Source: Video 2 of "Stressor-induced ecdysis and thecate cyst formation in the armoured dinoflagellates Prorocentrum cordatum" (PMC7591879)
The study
The authors expose laboratory cultures of this single-celled marine alga to stressors (such as centrifugation, cooling, salinity shifts and chemicals) and study ecdysis, the rearrangement of the cell covering. That covering consists of membranes and cellulose thecal plates, together called the theca. They count cells and examine them by light and electron microscopy.

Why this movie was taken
It is part of the basic description of ecdysis in living cells. It is a single-panel transmitted-light colour recording on an inverted microscope, with no fluorescent marker. The strain and the stressor used for this film are not stated. The cells were heated by the microscopic observation itself. Videos were acquired at 2 frames per second, then cropped and sped up to 25 or 30 frames per second. There is no printed clock or scale bar.

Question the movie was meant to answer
What do the cell and its covering look like over the recording, and does the cell change position or shape?

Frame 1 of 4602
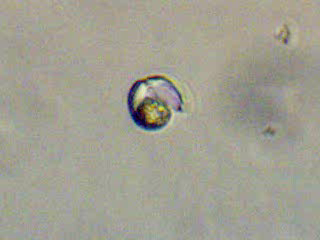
Prorocentrum cordatum is a single photosynthetic cell encased by two large cellulose plates, or valves, that meet along a suture. The plates lie in flattened vesicles beneath the plasma membrane, and two flagella normally emerge through small platelets at one end. Work on dinoflagellates shows that under stress the cell can shed its outer membranes and plates. The inner vesicle membrane then becomes the new cell surface, sometimes reinforced by a pellicle (PMC5029505), and the naked cell may later rebuild a theca. The authors' caption describes an already ecdysed cell, motile after shedding its theca but slowed by the heat of observation, so this recording probes what the cell does once cell and covering have come apart.

The theca gapes open, and the protoplast has rounded up and no longer fills it. The cell body, dense with pigment and granules, overlaps one valve, while a clear space separates it from much of the rest. This projection cannot show whether the cell is still between the valves or already lies above or below them. The curved, nearly empty shell ends in a free edge beside the opening, and a notch on its far side may be where the valves still hold together. The smooth, compact outline suggests that the protoplast's surface is intact, although this frame alone cannot prove viability. No flagella are resolved.

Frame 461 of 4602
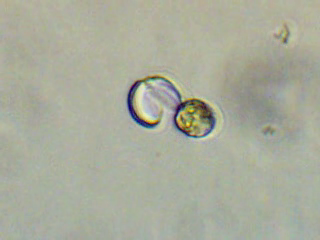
The protoplast moves clear of its theca and now lies outside it in projection, touching one valve's rim. It barely moves for the first twenty seconds, shifts across the gape by about two-fifths of its width within some eight seconds, then slips past the valves' free edges more slowly, over roughly four minutes in all if every acquired frame was kept. This may be the last step of leaving the theca, or a cell that was already out moving off an overlapping position. The empty theca stays put and keeps its shape, as expected of stiff cellulose plates, and its valves remain joined at the notch, supporting that as the hinge.

Nearby particles stay in place, so drift of the whole field does not explain the movement. Flagellar beating could move the cell, as the authors' description of it as motile implies, but no flagella are resolved; passive release is also possible. The lingering contact may be adhesion or a fine tether.

The freed cell keeps a smooth outline and its pigment, arguing against lysis. It looks slightly larger only as it comes out from the overlap with the valve, so this is not good evidence of water uptake. Its changing granule pattern suggests rotation or internal movement.

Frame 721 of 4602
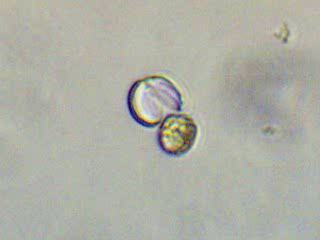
The naked protoplast stays beside its shed theca instead of leaving. It swings around the free edge of the valve it was touching until it lies across the mouth of the gape, now close to both rims. Most of this happens in the first minute, followed by a near-pause and a smaller shift toward the opposite valve, about two minutes in all if every acquired frame was kept. Pivoting near one rim strengthens the case for adhesion or a fine tether, though none is resolved. Weak flagellar beating or local flow could supply the push; there is no sustained swimming.

The cell's granules and pale regions change their arrangement, most clearly with the last shift, so it is probably rolling, although internal movement could contribute. Its outline becomes slightly less circular, perhaps from a new orientation or a flexible surface without plates. It shows no clear further enlargement, so continued swelling gains no support, and its retained pigment and distinct boundary still argue against lysis. The empty valves remain hinged and gaping.

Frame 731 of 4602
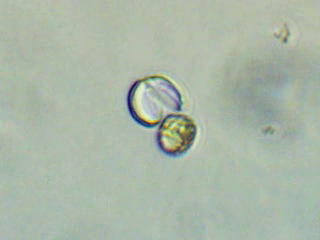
The naked protoplast pauses at the mouth of its empty theca: over about five seconds, if every acquired frame was kept, it neither swims off nor clearly changes size or shape. It still rests close to both valve rims, and any displacement is too small to count as movement. This fits the stop-and-go pattern seen so far and argues against vigorous flagellar beating at this moment, though it cannot separate weak adhesion from simply lying on the chamber floor.

Inside the cell, the pale region and the denser, pigmented side keep their places while the fine granules between them look slightly different. That could be a small roll or internal movement, but the colour balance of the whole field also shifts, so the subtle change in tint is not evidence of pigment loss. The protoplast's boundary stays distinct, with no sign of lysis, and the hinged valves hold the same gape.

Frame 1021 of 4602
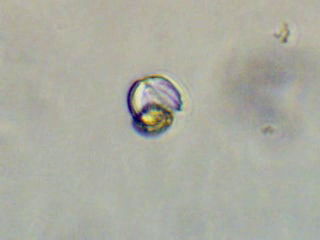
The naked protoplast moves back over its discarded theca instead of dispersing, and now straddles the rim of one valve. After a slow start it slides across the gape, nearly pauses, then shifts farther along that valve, over about two and a half minutes if every acquired frame was kept. The theca and nearby particles hold their positions, so the cell itself moves. Its return weakens simple lying on the chamber floor. Weak flagellar propulsion, as the authors' description of the cell as motile implies, would suffice; local flow or a lasting link such as adhesion or a fine tether remains possible. Neither tether nor flagella are resolved.

The valve edge crosses the cell's outline, but this projection cannot show whether the cell lies above, below or partly between the valves, so overlap is not proof of re-entry. The protoplast becomes more oval as its granules rearrange: probably a roll or tilt, perhaps with bending of its plate-free surface against the rim. Its pigment and closed boundary persist, with no sign of lysis.

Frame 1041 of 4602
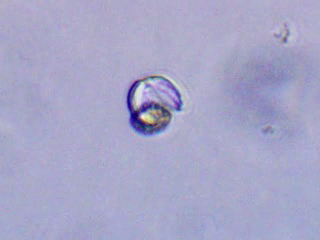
The naked protoplast is still creeping along the valve rim it straddles, moving a little farther from the opposite valve. Over about ten seconds, if every acquired frame was kept, it travels only a small fraction of its own width, but always in the same direction, while the theca and nearby particles stay put. This looks like the tail of the preceding slide. Such slow movement without leaving the rim suits weak propulsion or gentle flow acting against adhesion or a tether. It does not suit free swimming, and no flagella are resolved.

The pale region and granules travel with the cell and largely keep their arrangement, so it is mainly gliding, with at most a slight roll. Its oval shape persists without clear swelling, and its closed outline still gives no sign of lysis. The pigment looks duller only as the whole field's colour balance shifts, so this is not evidence of bleaching. The empty valves hold the same gape.

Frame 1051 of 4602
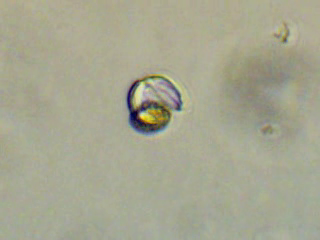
The naked protoplast has almost stopped on the valve rim it straddles. Over about five seconds, if every acquired frame was kept, it shifts by at most a few hundredths of its width, slightly farther from the opposite valve and toward the hinge, while the theca and nearby particles hold still. This probably continues the same slow creep, but it is close to the limit of what can be resolved. It fits weak propulsion or gentle flow acting on a cell held by adhesion or a fine tether, and gives no evidence of re-entry.

The pale region and pigmented granules keep their arrangement, so the cell is not rolling appreciably, and its oval outline neither swells nor breaks. The pigment looks richer only because the whole field's colour balance has shifted back; the earlier dullness was therefore not bleaching, and this is not new pigment. The empty valves remain hinged at the same gape.

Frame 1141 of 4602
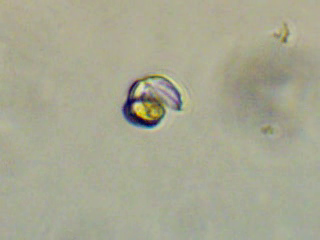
The naked protoplast resumes its creep along the valve rim, travelling about a fifth of its width toward the hinge and away from the opposite valve in roughly 45 seconds, if every acquired frame was kept. The motion is gradual and keeps one direction, while the theca and nearby particles stay put, so the near-stop noted before was only a slowing. Persistent slow movement along the valve fits weak flagellar propulsion or gentle flow acting on a cell held by adhesion or a tether, though neither flagella nor tether is resolved.

This time the cell also turns: its pale region and dark granules shift within the pigmented area, and its long oval becomes more compact with a slightly angular side. A roll or tilt is the likeliest cause, perhaps with bending of the plate-free surface against the rim. The cell now projects farther beyond the valve's outer side, which gives no support to re-entry. Its closed outline and retained pigment still argue against lysis.

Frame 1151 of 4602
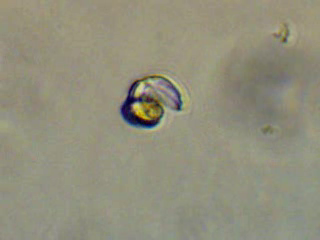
The naked protoplast keeps creeping outward across the valve rim, away from the opposite valve. It covers only about two hundredths of its width in about five seconds, if every acquired frame was kept, while the theca and nearby particles hold still. The shift is close to the limit of what can be resolved, but it has the same direction and about the same pace as the preceding creep, so it is probably real. It now shows little progress toward the hinge. Continued outward movement further weakens the idea of re-entry and fits weak flagellar propulsion or gentle flow acting on a cell still in contact with its theca; neither flagella nor a tether is resolved.

The pale region and granules travel with the cell in much the same arrangement, so it mainly slides, with at most a slight roll broadening its dark outer side. Its closed outline and retained pigment give no sign of lysis or clear swelling; the duller tint affects the whole field.

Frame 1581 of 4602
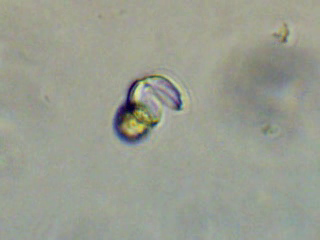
The naked protoplast works across the valve it was straddling and now lies mostly outside it, leaving the gape almost clear. Over about three and a half minutes, if every acquired frame was kept, it first shifts back toward the hinge, then slides outward, reverses slightly, and finally moves along the valve toward its free edge. The valves and nearby particles stay put. These reversals suit weak, irregular flagellar propulsion or shifting flow acting on a cell still loosely held by adhesion or a tether; neither flagella nor tether is resolved.

The valve's wall now crosses the cell as a sharp line while the exposed part is softer, so the cell probably passes above or below the valve, not through it. The two-lobed look is therefore more likely overlap and refraction than constriction. The oval and angular shapes noted earlier probably included the valve's own edge, which weakens the case for bending. The exposed part is smoothly rounded and pigmented, with no sign of lysis; its larger appearance does not establish swelling.

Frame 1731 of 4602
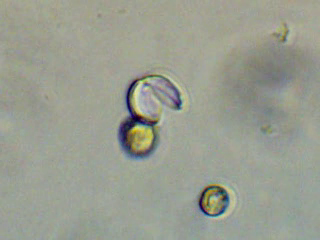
The naked protoplast slides off the overlapped part of the valve and now rests against its free edge. It covers roughly two-fifths of its width in about 75 seconds, if every acquired frame was kept, slowing toward the end, while the theca stays put. As the overlap clears, the valve's end reappears intact and the cell is a single rounded body, confirming that the two-lobed look was overlap rather than constriction. The cell's blurred, dark margin beside the sharp theca suggests that it lies at another height, so apparent contact may not be adhesion, and its size cannot be compared reliably. Weak propulsion or local flow could still drive the slide.

A second pigmented, rounded cell appears nearby within about 12 seconds and then barely moves. It may have swum, drifted or settled into view; its arrival is not division of the first cell, which remains whole. Whether it still has a theca is unclear. Both cells keep closed outlines, with no sign of lysis.

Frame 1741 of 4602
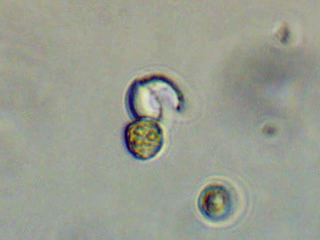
The naked protoplast stays beside the free edge of its shed valve, and the apparent transformation is a refocus, not a response. Its outline and interior sharpen within about 1.5 seconds, if every acquired frame was kept, while the theca, second cell and particles blur together; little then changes. This confirms that the protoplast's mid-level lies at a different height from the theca, probably partly above or below the valve's edge. Its small sideways displacement could be optical, so it is not good evidence of movement.

In focus, the protoplast is slightly longer than wide, with a continuous boundary. Pigmented material and rounded inclusions fill it, probably chloroplast lobes with storage bodies or vacuoles, though their identity cannot be settled here. This is better evidence than before that the cell kept its contents through ecdysis, although it does not prove viability. No flagella or tether are resolved even now. The second cell, smaller when each is in focus, has not visibly swollen or lysed; its broader halo is defocus.

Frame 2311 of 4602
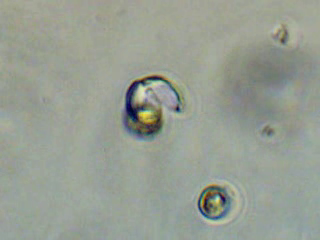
The naked protoplast circles the end of its shed valve and climbs back over it, so it is free of the theca but does not leave its vicinity. Over nearly five minutes, if every acquired frame was kept, it first slides almost half its width around the valve's tip toward the gape, then creeps inward across the gape's mouth. Finally it shifts back across the valve, while the theca, particles and second cell stay put. This turn is about the tip of the other valve from the one it pivoted round early on, so adhesion at one fixed point is unlikely; a slack tether or simple aimless motility could each keep it near. During the slide the cell alone smears for a moment while everything around it stays sharp, so it probably jerks within a single exposure. Weak flagellar beating could drive both; neither flagella nor tether is resolved.

Its granules rearrange during the slide, so it is probably rolling as well. The brief pointed outline and apparent shrinkage coincide with overlap, and the final softness with refocusing onto the theca, so neither demonstrates contraction. The bright patch is probably pigment seen through the refracting valve. Retained pigment still argues against lysis, and overlap does not establish re-entry.

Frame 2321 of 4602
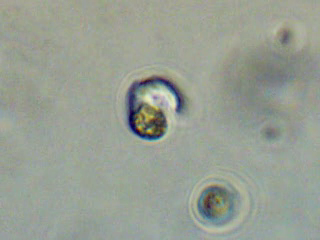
The naked protoplast stays put over the end of its shed valve. The apparent change is a refocus from the theca to the cell, completed within about 3.5 seconds if every acquired frame was kept. As the protoplast sharpens, the valves, second cell and particles all soften together. Even while overlapping the valve, then, the protoplast's mid-level lies at a different height, which favours a position partly above or below the valve over re-entry between the valves. Its slight shift toward the gape could be optical and is not good evidence of propulsion.

In focus, the bright patch gives way to pigmented lobes and granules throughout the cell, supporting the view that refraction produced it rather than a local change in pigment. The closed, slightly angular oval outline again argues against lysis or marked contraction, though the angular side may include the valve's edge. Neither flagella nor a tether is resolved, so what keeps the cell beside its theca remains unknown. The second cell's wider halo is defocus, not swelling.

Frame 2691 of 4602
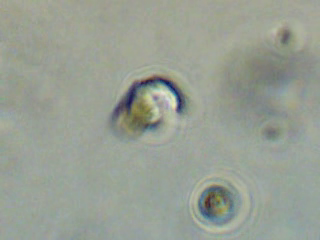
The naked protoplast works its way back out across its shed valve and begins to jerk. Over about three minutes, if every acquired frame was kept, it first edges slightly inward, then slides outward by roughly half its width and slows, ending astride the valve's wall. Its granules rearrange along the way, so it probably rolls while sliding. A blurred body appears only briefly nearby, so something swims or drifts through the chamber, yet the second cell and settled particles hold still, which argues against strong local flow.

Several times, and again at the end, the cell turns pale and smeared for a few seconds and then recovers its sharp outline and pigment in place. The theca, second cell and particles keep the same focus through these episodes, so the blur belongs to the cell. It is probably rocking or darting to and fro by about a third of its width or more during an exposure, too fast for its slow net creep to explain. Beating flagella are the likeliest cause, in keeping with the authors' description of the cell as motile, though none is resolved. The smear is therefore neither lysis nor refocusing, and it shows an active cell. The overlap again gives no evidence of re-entry.

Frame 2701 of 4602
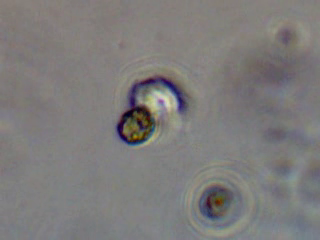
The naked protoplast stops jerking and rests beside the end of its shed valve, so its outline and pigment snap back. A small change of focus and a dimmer field arrive at the same moment: the second cell's halo widens slightly. They do not explain the recovery, because the cell was just as sharp a few seconds before its last smear.

The cell also comes to rest about a quarter of its width farther from the hinge than where it last looked sharp, while the theca shifts far less, so the jerking probably carried it along. Over the next few seconds it holds its place. This alternation of jerks and rest suits intermittent flagellar beating, although no flagella or tether are resolved.

The cell is compact, closed and packed with pigmented lobes and granules, again arguing against lysis; its darker look follows the dimmer field. Its granule pattern differs from that before the jerk, probably from a roll. Faint blurred bodies appear farther off, suggesting other material drifting or swimming at another depth.

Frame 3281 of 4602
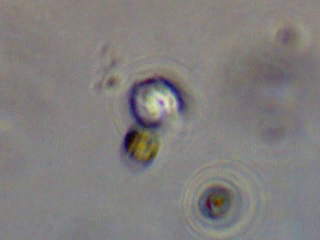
The naked protoplast slides around the end of its shed valve while darting repeatedly to and fro, so it is motile although it makes little headway. Over nearly five minutes, if every acquired frame was kept, it travels about three-fifths of its width away from the hinge, far enough for the valve's tip to reappear intact.

On top of this creep the cell alone smears into parallel streaks in some frames and is sharp again, in almost the same place, within seconds. The theca and second cell keep their focus throughout. The streaks run toward and away from the theca and span about half the cell's width, with one double image reaching slightly farther. This is the cell swinging out and back within one exposure, far too fast for thermal jitter. Flagellar beating is the likely motor; in the related P. pervagatum, cells held in mucus make short, choppy jumps (PMC10384473). Returning to the same spot each time fits a reversing beat or an elastic hold such as mucus or an attached flagellum, but neither flagella nor tether is resolved. The blocky outline and pale crescent at the end belong to this swing, not to a bleb or a lifting surface layer.

A loose cluster of particles drifts past the cell and then alongside the theca, so some flow or cell-driven stirring exists at that level. The cell's granules rearrange between sharp frames, so it probably also rolls. Its pigment remains confined.

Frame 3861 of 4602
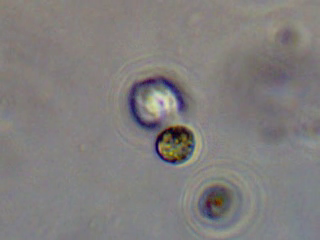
The naked protoplast briefly separates from its shed theca, then returns to it under what looks like its own power. Over nearly five minutes, if every acquired frame was kept, it first backs away until clear medium, about a quarter of its width, separates it from the valve's tip. While standing clear it still smears in several frames as the theca and second cell stay sharp, so the to-and-fro jerks do not need contact with the theca. It then crosses back by about a third of its width within some eight seconds, turning as it goes, and slides more slowly around the tip to the mouth of the gape. Motility and visible separation argue against continuous surface adhesion; a slack, fine tether could still limit its range, though none is resolved, and loose particles still drift through the chamber.

After the quick return the cell looks sharper, with a brighter rim, although the theca and second cell have not changed focus, so it has probably changed height or orientation as well. The outer pale crescent vanishes in the sharp frames, as expected of a smear and not of a bleb. Later a pale zone appears inside the boundary and shrinks as the granules rearrange, probably a clearer region of cytoplasm or vacuole turning with the rolling cell. Pigment remains enclosed, with no sign of lysis or a rebuilt theca.

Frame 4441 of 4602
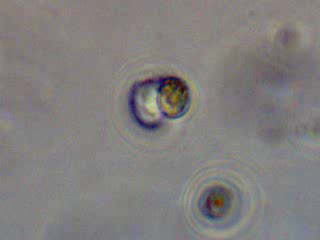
The naked protoplast returns over its shed theca, crossing the gape and ending mostly over one valve, with its outer side projecting past the wall. It travels a little more than its own width toward the hinge side over nearly five minutes, if every acquired frame was kept. Along the way it again smears for moments while the theca and second cell stay sharp, so it is still jerking as it creeps. Intact P. cordatum swims at 110–200 µm per second (PMC10384473), many body lengths each second, so this cell is moving but is badly impaired; the authors attribute its slowness to heating during observation. Thermal jitter could add to the slow wandering but not to the jerks. Flagellar beating is the likeliest driver of the jerks, and gentle flow or a slack tether could help steer the net path; neither flagella nor tether is resolved.

The rounded outline becomes oval in sharp frames before overlap is extensive, and the granules rearrange, so the cell is probably rolling or tilting, perhaps with slight bending. The position resembles the start of the film, but the projection cannot distinguish lying above or below the valve from re-entry. The protoplast stays pigmented and closed, with no sign of lysis or a visible new theca; the second cell is unchanged.

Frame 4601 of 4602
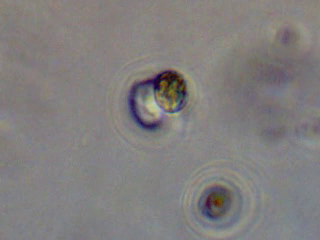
The naked protoplast ends the recording still overlapping its discarded theca. Over about 80 seconds, if every acquired frame was kept, it creeps slowly toward the hinge side by up to a fifth of its width, slightly faster in the second half. During that shift it softens into faint oblique streaks and then sharpens, while the theca and second cell keep their focus. Renewed small rocking or a change of height could each do this, and the two cannot be told apart here; its rearranged granules suggest a small roll. The large jerks seen earlier do not recur. Flagella and tether remain unresolved.

Across the film, the ecdysed cell is free of stiff valves that stay hinged and gaping, and it stays motile, creeping and at times jerking to and fro, without dispersing. Its own rapid movement shows that it was alive and active for much of the recording, and its smooth, closed oval outline and retained pigment argue against lysis at the end. No new theca is visible. A thin pellicle or early plate formation could escape this resolution, so whether the covering is being rebuilt remains open.

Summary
In *Prorocentrum cordatum*, stiff cellulose plates confine the protoplast. Ecdysis separates the two, leaving a new outer membrane, sometimes backed by a pellicle, as known from other dinoflagellates. The authors' caption for this film describes an already ecdysed cell that is motile but slowed by heating during observation, and the frames fit that. At 2 frames per second with every frame kept, the film covers about 38 minutes. At the start the theca already gapes and a rounded protoplast overlaps it. By about 4 minutes it lies outside, in projection. It then creeps and probably rolls around the valves. It straddles one rim near 9 minutes and rests beside that valve's tip at 14 minutes, when a second cell has entered the field and come to rest. It crosses the valve again by 22 minutes, briefly stands clear between 27 and 32 minutes, then returns and finishes overlapping the other valve. Once near 16 minutes, and often from about 19 to 37 minutes, the cell alone smears while its surroundings stay sharp: it jerks to and fro, by up to about half its width, within single exposures. The empty theca stays in place with its valves joined at one end. The jerks point to an active, living cell, and the closed outline and retained pigment argue against lysis. Flagella are the likely motor but are not resolved; flow or a slack tether may help shape the slow net path.

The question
The movie answers this largely. The cell clearly changes position: it overlaps the theca in frame 1, lies outside by 461, beside the valve tip in 1731, clear of it between 3281 and 3861, and overlapping the opposite valve in 4601. It moves in two ways, a slow creep and quick jerks (2681 to 2691, 3209, 3281). The covering remains a rigid, hinged, empty shell throughout (best seen in 1041 and 1731). Shape change is less certain. The protoplast looks round in 1731 and oval in 4601, but rolling and overlap could explain this; the blocky or pale shapes in 2691 and 3281 are motion smears, and lasting swelling or shrinkage is not shown. Plate opening happened before frame 1, whether the cell was still between the valves then is unknown, and membranes, pellicle and any new plates are unresolved.

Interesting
1. The cell jerks out and back along one line and returns to nearly the same spot (3201 to 3297). It may be beating its flagella against an elastic hold, such as mucus or an attached flagellum; the related P. pervagatum attaches to its mucus traps by the longitudinal flagellum and also makes short jumps, and P. cordatum makes similar traps (PMC10384473). That the cell moves is fairly certain, the hold is a guess. High-speed imaging with flagellar and polysaccharide staining would test this.

2. The valves stay joined at one end while the cell is free (1041, 1731). Ecdysis may open the suture only partly, leaving a plate or membrane hinge. The persistent joint is fairly certain; its composition is a guess. Calcofluor and membrane dyes, with electron microscopy of shed thecae, would identify it.

3. The jerks are absent from the early part of the film, first appear near frame 1889 and become common after 2321. The cell may be regaining flagellar activity after ecdysis, or responding to accumulating heat; one cell and an uncalibrated exposure leave confidence low. Filming ecdysed cells at controlled temperature, with deflagellated or fixed cells as controls, would separate these.

